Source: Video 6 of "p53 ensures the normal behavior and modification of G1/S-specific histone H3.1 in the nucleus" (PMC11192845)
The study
The authors ask whether p53 affects how the histone H3.1, made mainly during the G1/S phase, behaves and is modified in the nucleus of cultured human and mouse cells.

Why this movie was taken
It is one of a set of photobleaching (FRAP) recordings made with or without p53 QM. The cells are H1299, a human cancer line lacking p53, here expressing p53 QM, a p53 with four mutations in its transactivation domain. Dronpa, a reversibly photobleachable fluorescent protein, was knocked in at the end of the HIST1H3A gene, so green shows H3.1-Dronpa. Cells were blocked with thymidine. Nuclear fluorescence was bleached for 0.5 s with a full-power 488 nm laser; the caption links photobleaching to frames 1, 2 and 3. Images were then taken every 5 min for 2–3 h (35 frames in the file). Single confocal view; the caption assigns it to nuclei #3/#4 of a figure, but they are not labelled in the frames. No clock or scale bar is printed.

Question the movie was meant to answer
After nuclear photobleaching, does H3.1-Dronpa signal change over time in cells expressing p53 QM, and where in the nucleus?

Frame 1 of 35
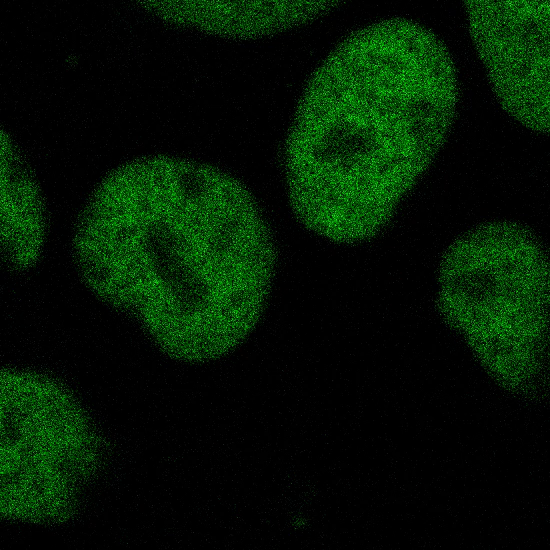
In these H1299 nuclei, H3.1-Dronpa is distributed through interphase chromatin. Signal fills each nucleus with a fine, uneven texture, is weak in the large internal regions that are probably nucleoli, and is nearly absent from the cytoplasm, so little tagged histone is waiting there for import at a detectable level. No nucleus has condensed chromosomes, which fits a thymidine block that starves cells of balanced nucleotides and holds them around G1/S or in S phase. Nuclei differ modestly in brightness, perhaps through expression, cell-cycle stage or focal depth.

From other work, H3.1 is made mainly for S phase, imported with chaperones and deposited with H4 by CAF-1 behind replication forks. Once in nucleosomes it exchanges very slowly. p53 QM is altered in its transactivation domain, so the cells have p53 protein with impaired gene activation.

The bleach will darken nuclear Dronpa, and any later signal would have to come from newly made or imported H3.1-Dronpa, movement from unbleached areas, or Dronpa switching back on, since its off state is reversible. Where signal returns may help separate these. No nucleus yet has an obvious bleached zone, so this frame looks like the pre-bleach state and serves as the baseline.

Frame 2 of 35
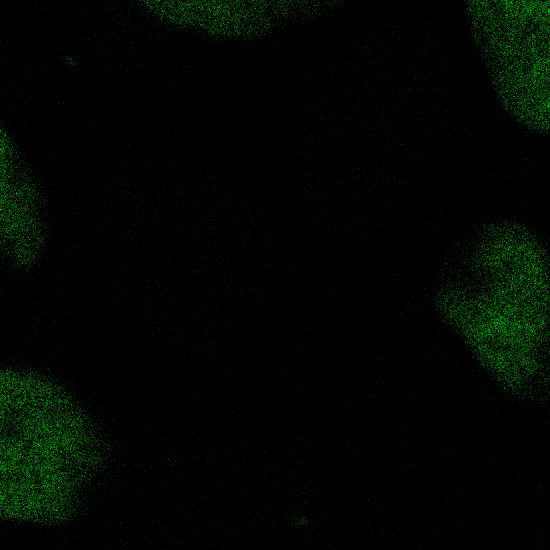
The laser has switched off or destroyed the Dronpa on H3.1 throughout the two central nuclei, leaving about 1% of their earlier signal. The histones themselves have almost certainly stayed in place: 0.5 s of light silences the fluorophore, whereas nucleosomal H3.1 would not leave chromatin that fast. Because both nuclei were darkened whole, neither keeps a visible bright reservoir in this plane, so later signal should mostly reflect new or imported H3.1-Dronpa, or Dronpa switching back on.

The surrounding nuclei stay fluorescent but have lost roughly a quarter to two-fifths of their signal. Faint specks outside the nuclei do not all dim with them, so this is probably Dronpa itself responding to stray bleaching light or to imaging rather than a lower camera gain. The neighbours are therefore imperfect references. The neighbour to the right lost most along the side facing the bleached pair. That dark part has not evened out with the rest of its nucleus, which fits H3.1 held largely in chromatin, since free protein usually mixes within seconds; the exact delay after bleaching is unknown.

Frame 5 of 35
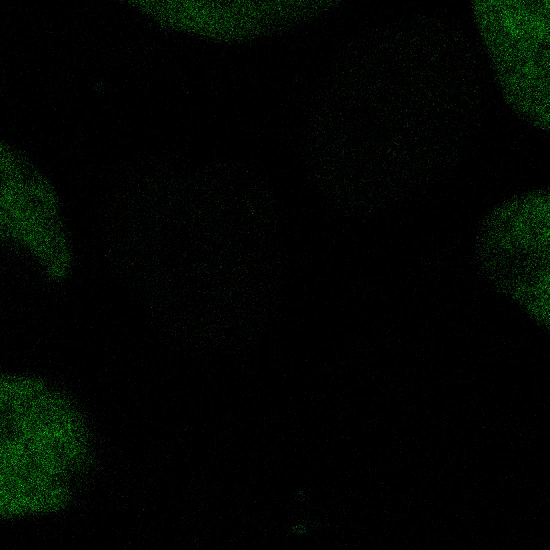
The two bleached nuclei begin to regain a very faint H3.1-Dronpa signal. Their outlines are almost lost just after the bleach but become discernible in the last two frames, as the signal climbs from about 1% to 3% of its starting level, so this small gain takes minutes. It is spread thinly through each nucleus, without a clear rim, focus or replication-like pattern, and remains far below that of the neighbours.

Newly imported H3.1-Dronpa could contribute, but Dronpa switching back on in histones that never moved is at least as plausible. The unbleached neighbours change by only a few per cent, so a focus or brightness shift of the whole field cannot explain a roughly threefold to fourfold gain. Fresh synthesis alone would probably be slow to show, because new Dronpa must fold and mature before it fluoresces.

The partly bleached neighbour keeps its dark region at first, then loses contrast there as the nucleus shifts and changes profile. Dronpa reactivation, some histone exchange or a new optical slice could explain this, so it does not show that H3.1 is mobile.

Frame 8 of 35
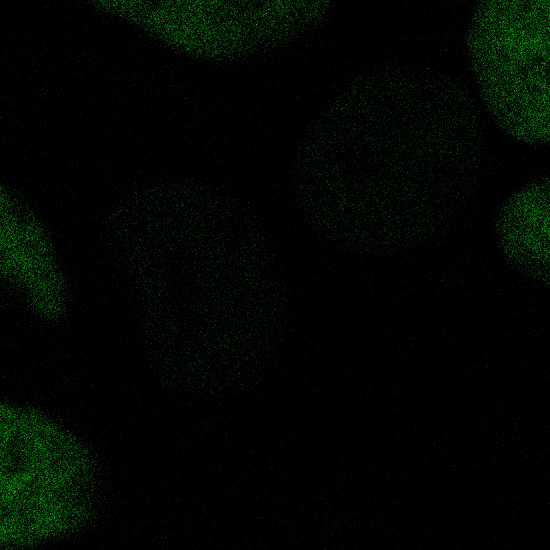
The two bleached nuclei keep regaining H3.1-Dronpa signal slowly, over roughly 15 minutes, and it now follows the layout of chromatin. Both outlines are clearer than before, and each nucleus contains weaker internal patches that are probably nucleoli, so the returning signal is not simply an even haze. There is still no distinct rim or cluster of replication-like foci, and both nuclei remain far dimmer than their neighbours.

The unbleached nuclei show no matching steady rise, which makes a shared focus or brightness change a weaker explanation for the gain. That does not identify its source: Dronpa switching back on in place would restore the chromatin pattern, as would scattered deposition of imported H3.1. In other work, Dronpa's spontaneous recovery in the dark takes hours, so a small fraction returning this early could suffice.

The partly bleached neighbour now looks fairly even, but a smaller part of it is in view, so histone exchange cannot be inferred.

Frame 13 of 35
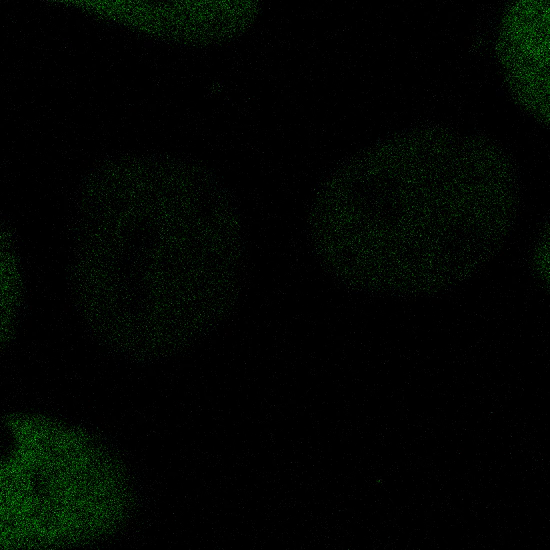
The two bleached nuclei continue to regain H3.1-Dronpa over these 25 minutes, gradually and without a sudden step, so that both stand out clearly from the cytoplasm roughly 50 minutes after the bleach. The signal is still spread through the chromatin, and the probable nucleoli show as sharper gaps; neither nucleus has built up a bright rim or foci. The lasting nucleoli-sparing layout argues against a freely diffusing pool as the main source.

The unbleached neighbours do not gain in parallel, and some look dimmer as they drift out of view, so a general brightening is unlikely. By now newly made, matured H3.1-Dronpa is a more plausible contributor than at first, but thymidine should limit fork-coupled deposition, and Dronpa reactivating in place would give the same even pattern.

Both bleached nuclei also shift and change outline, the right one becoming a tilted oval, probably from cell movement and nuclear turning. A changed optical slice could therefore account for some of the sharper nucleolar gaps.

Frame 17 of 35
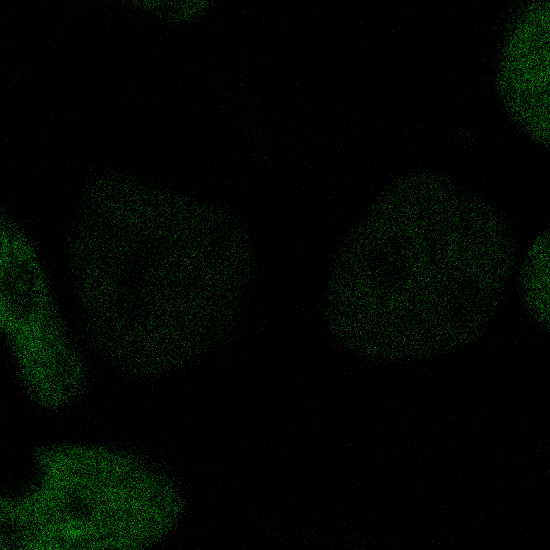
The two bleached nuclei keep regaining H3.1-Dronpa, and as fast as before: over these 20 minutes their signal grows by about a third, to roughly 16-17% of its pre-bleach level. The unbleached nuclei show no matching rise, so a focus or brightness shift of the whole field is unlikely. A little over an hour after the bleach the pair still remain far dimmer than those neighbours, so most of the original H3.1-Dronpa has been neither reactivated nor replaced by fluorescent copies. A continuing supply of newly made histone and gradual switching-on of Dronpa in place would both give such a steady climb.

Meanwhile the nuclei move and deform. The left bleached nucleus becomes angular, with one side flattening, and the right one turns and rounds up, while an elongated, narrow-waisted nucleus slides in alongside the left one. Cytoskeletal forces on migrating cells probably drive this. Through these changes the signal stays spread through chromatin and weak in the probable nucleoli, as expected for chromatin-bound H3.1. No nucleus shows condensed chromosomes, so none in view is visibly dividing.

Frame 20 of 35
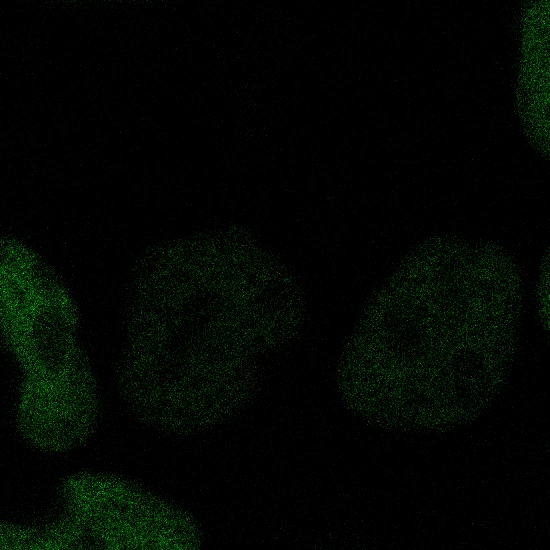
The H3.1-Dronpa signal in the two bleached nuclei is still climbing without slowing: over these 15 minutes each gains about another fifth, reaching roughly 19-20% of its starting level almost an hour and a half after the bleach. Both remain much dimmer than the unbleached nuclei, whose signal does not rise in parallel as a group. Small changes between neighbouring frames conceal this trend, which is steady over the whole interval. It keeps slow arrival of new histone open as a source, alongside Dronpa switching back on, and because imaging may erase some signal the climb could underestimate the true input.

The cells keep moving. Both bleached nuclei travel the same way, while the nucleus at the upper edge leaves in the opposite direction, so stage drift alone cannot explain it. The left bleached nucleus trades its angular outline for a bean shape with a shallow dent, probably from cytoskeletal or neighbour forces. The right one lengthens and shows two probable nucleoli as weak gaps, perhaps through a changed optical slice. The signal still follows chromatin, with no lasting rim or foci.

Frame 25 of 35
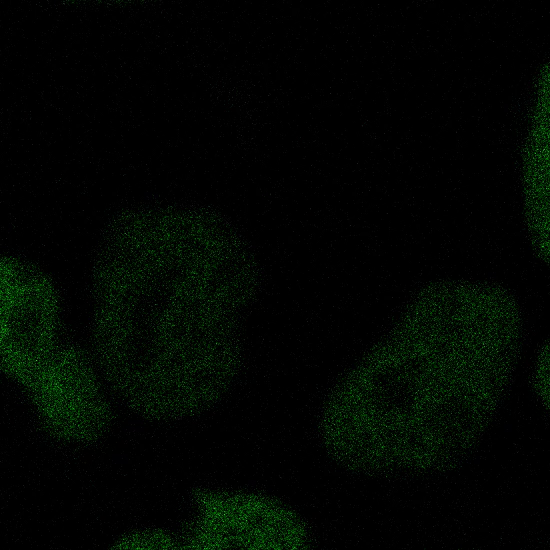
The two bleached nuclei go on regaining H3.1-Dronpa: over these 25 minutes each gains a further fifth to a quarter, reaching roughly 23-25% of its starting level nearly two hours after the bleach. The signal still fills chromatin, spares the probable nucleoli and forms no lasting rim or foci. Most of the darkened H3.1 has still not been reactivated or replaced by fluorescent copies. Slow input into stable chromatin, with fork-coupled deposition limited by thymidine, would explain this, and so would slow Dronpa reactivation. Some unbleached nuclei become slightly dimmer, so part of the narrowing contrast with them is their loss, not recovery.

The bleached nuclei now part, which shows independent cell movement: the left one rounds out its dent and nears the waisted neighbour, while the right one shifts away and lengthens. The waisted nucleus pinches more tightly midway, then its waist relaxes and it bends. Its lobes neither separate nor show condensed chromosomes, so cytoskeletal squeezing or a changed optical slice is likelier than division.

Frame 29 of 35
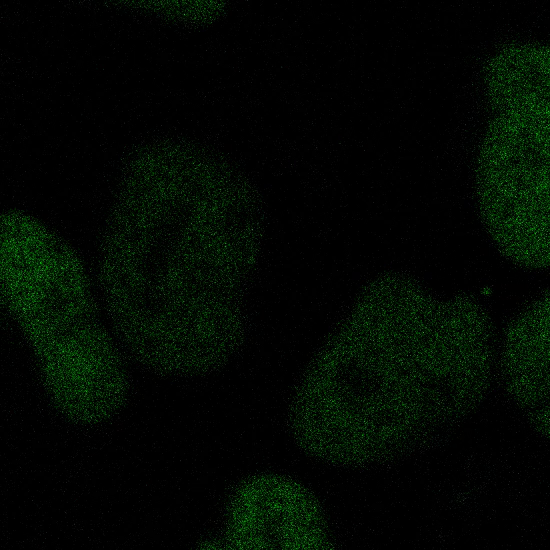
The H3.1-Dronpa signal in the two bleached nuclei now rises more slowly. Over these 20 minutes, to a little over two hours after the bleach, each gains only about 5%, reaching roughly a quarter of its starting level, and the signal still follows chromatin and spares the probable nucleoli, with no rim or foci. A shrinking pool of reactivatable Dronpa, a falling supply of new histone, or growing imaging losses as the signal brightens could each slow the climb. The right one is brighter than the left, but it was also brighter before the bleach; as a fraction of their own start the two have recovered almost equally, so there is no sign of faster histone exchange in one of them.

The nuclei keep deforming. The right bleached nucleus progressively forms a notch between two lobes, the left one lengthens, and the waisted neighbour broadens at its middle, arguing further against division. Cytoskeletal forces probably drive these changes. A small speck appears intermittently between the right bleached nucleus and its neighbour. Similar specks have come and gone elsewhere in the field since the start, some without dimming in the bleach, so fluorescent debris is likelier than a micronucleus.

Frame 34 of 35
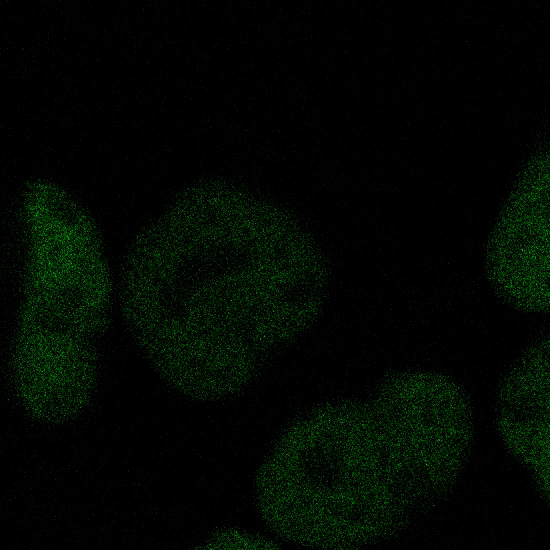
The two bleached nuclei continue their slower return of H3.1-Dronpa: over these 25 minutes each gains a little over a tenth, reaching about 28-30% of its starting level some two hours and thirty-five minutes after the bleach. The unbleached nuclei stay level or dim slightly, so the gain is not shared. In both bleached nuclei the signal still fills chromatin without a rim or foci, and the probable nucleoli remain weak, with a long, curved gap now clear in the left nucleus. Mostly stable nucleosomal H3.1 with slow fluorescent input fits this, though slow deposition, Dronpa reactivation and imaging losses cannot be separated here.

The neighbour beside the right bleached nucleus shows a dimmer part meeting a brighter end along a sharp line. If it is the partly bleached nucleus back in view, which is probable from its position, its darkened and bright chromatin have not mixed, although a fold or nucleolus lies at the line.

The nuclei keep reshaping: the left one broadens and rounds, while the right one moves away and its notch opens into a shallow shoulder, so its lobes were not dividing. A small speck appears well away from the right nucleus and is later lost from view, more like drifting debris than a tethered micronucleus.

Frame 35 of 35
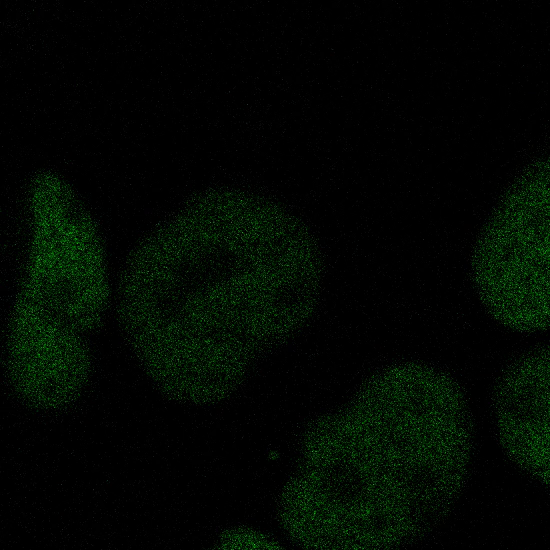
The two bleached nuclei end the recording, about 2 h 40 min after the bleach, with H3.1-Dronpa at close to 30% of its starting level and below that of the unbleached nuclei; the last 5 minutes add only a few per cent, near the limit of frame-to-frame flicker. The signal stays diffuse through chromatin and weak in the left nucleus's long probable nucleolus, with no rim or foci. Overall, these p53 QM cells show a continuous return that slows to roughly half to two-thirds of its early rate but never visibly stops, consistent with mostly stable nucleosomal H3.1 and slow new input under thymidine. Dronpa reactivation could supply part or even most of the return, and this movie alone cannot show what p53 QM contributes.

The right nucleus broadens and its nucleolar gap blurs, probably as it turns or changes optical slice, while the waisted neighbour pinches again without condensed chromosomes. A small speck reappears beside the right nucleus; whether it is the earlier one is not visible.

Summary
H3.1 is made mainly for S phase, imported with chaperones and built into nucleosomes behind replication forks, where it then exchanges slowly. Before the bleach (frame 1), H3.1-Dronpa filled the chromatin of these thymidine-blocked nuclei and was weak in the probable nucleoli. The laser then silenced Dronpa across two whole nuclei, leaving about 1% of their signal (frame 2), while the histones almost certainly stayed in place. Faint signal returned within about 10 minutes (frame 5) and followed chromatin by about 25 minutes (frame 8).

The return was continuous, with no plateau: about 7% of the starting level in frame 8, 16-17% in frame 17, 23-25% in frame 25 and 29-31% in frame 35, about 2 h 40 min after the bleach. It ran at 13-14% of the starting level per hour at first and slowed to 7-8% per hour after frame 25. Unbleached nuclei lost a quarter to two-fifths of their signal at the bleach, never regained it, and drifted slightly lower. The nuclei moved and deformed throughout, and none in view visibly divided.

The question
Yes, H3.1-Dronpa signal rises after bleaching in these p53 QM cells, in both nuclei and to the same fraction, nearly 30% of its starting level (display brightness, assuming a linear scale). It returns diffusely through chromatin, weakly in the probable nucleoli, with no lasting rim or foci in this plane.

The movie answers timing and location, but not source: it cannot separate new H3.1 from Dronpa reactivation. The companion recordings give a first comparison for p53 QM. At frame 28, the nuclei here and in the other two p53 QM movies had regained about 25-30%. Without p53, three of four nuclei had regained about 14-16% and one about 29%. That suggests a faster return with p53 QM, but the groups overlap, nuclei are few, and magnification and brightness differ. Two of the three recordings without p53 also show coarser patches and brighter chromatin around nucleoli as signal returns, not seen here; sharper imaging could contribute.

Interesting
1. Bleached and unbleached nuclei converge in brightness (frames 8 to 35), mostly because the bleached ones rise. Repeated imaging that switches Dronpa off, balanced by spontaneous switching on, could draw all nuclei toward one level without any histone moving. I am sure of the convergence, not of its cause. Fixed cells imaged identically, and live cells given cycloheximide, would separate switching from new synthesis.

2. Partly bleached nuclei keep their dark side. Here it is clear just after the bleach (frame 2), and a neighbour that is probably the same nucleus shows a sharp dim-bright line in frames 30 to 35. In another p53 QM recording (Video 4), a half-bleached nucleus still has a distinct bright strip about 1 h 40 min later. Bleached and unbleached H3.1 therefore mix little across one nucleus, so the return elsewhere is unlikely to be histone redistributing. Half-nucleus bleaching with z-stacks, with and without p53 QM, would measure this.

3. The waisted nucleus repeatedly pinches and relaxes without condensed chromosomes (frames 20 to 35). Reshaping is clear; cytoskeletal squeezing is a guess that actin and lamin markers with mild myosin inhibition would test. The small specks outside nuclei are probably debris: they come and go across the whole field, and in frame 2 one did not dim while every nucleus did.

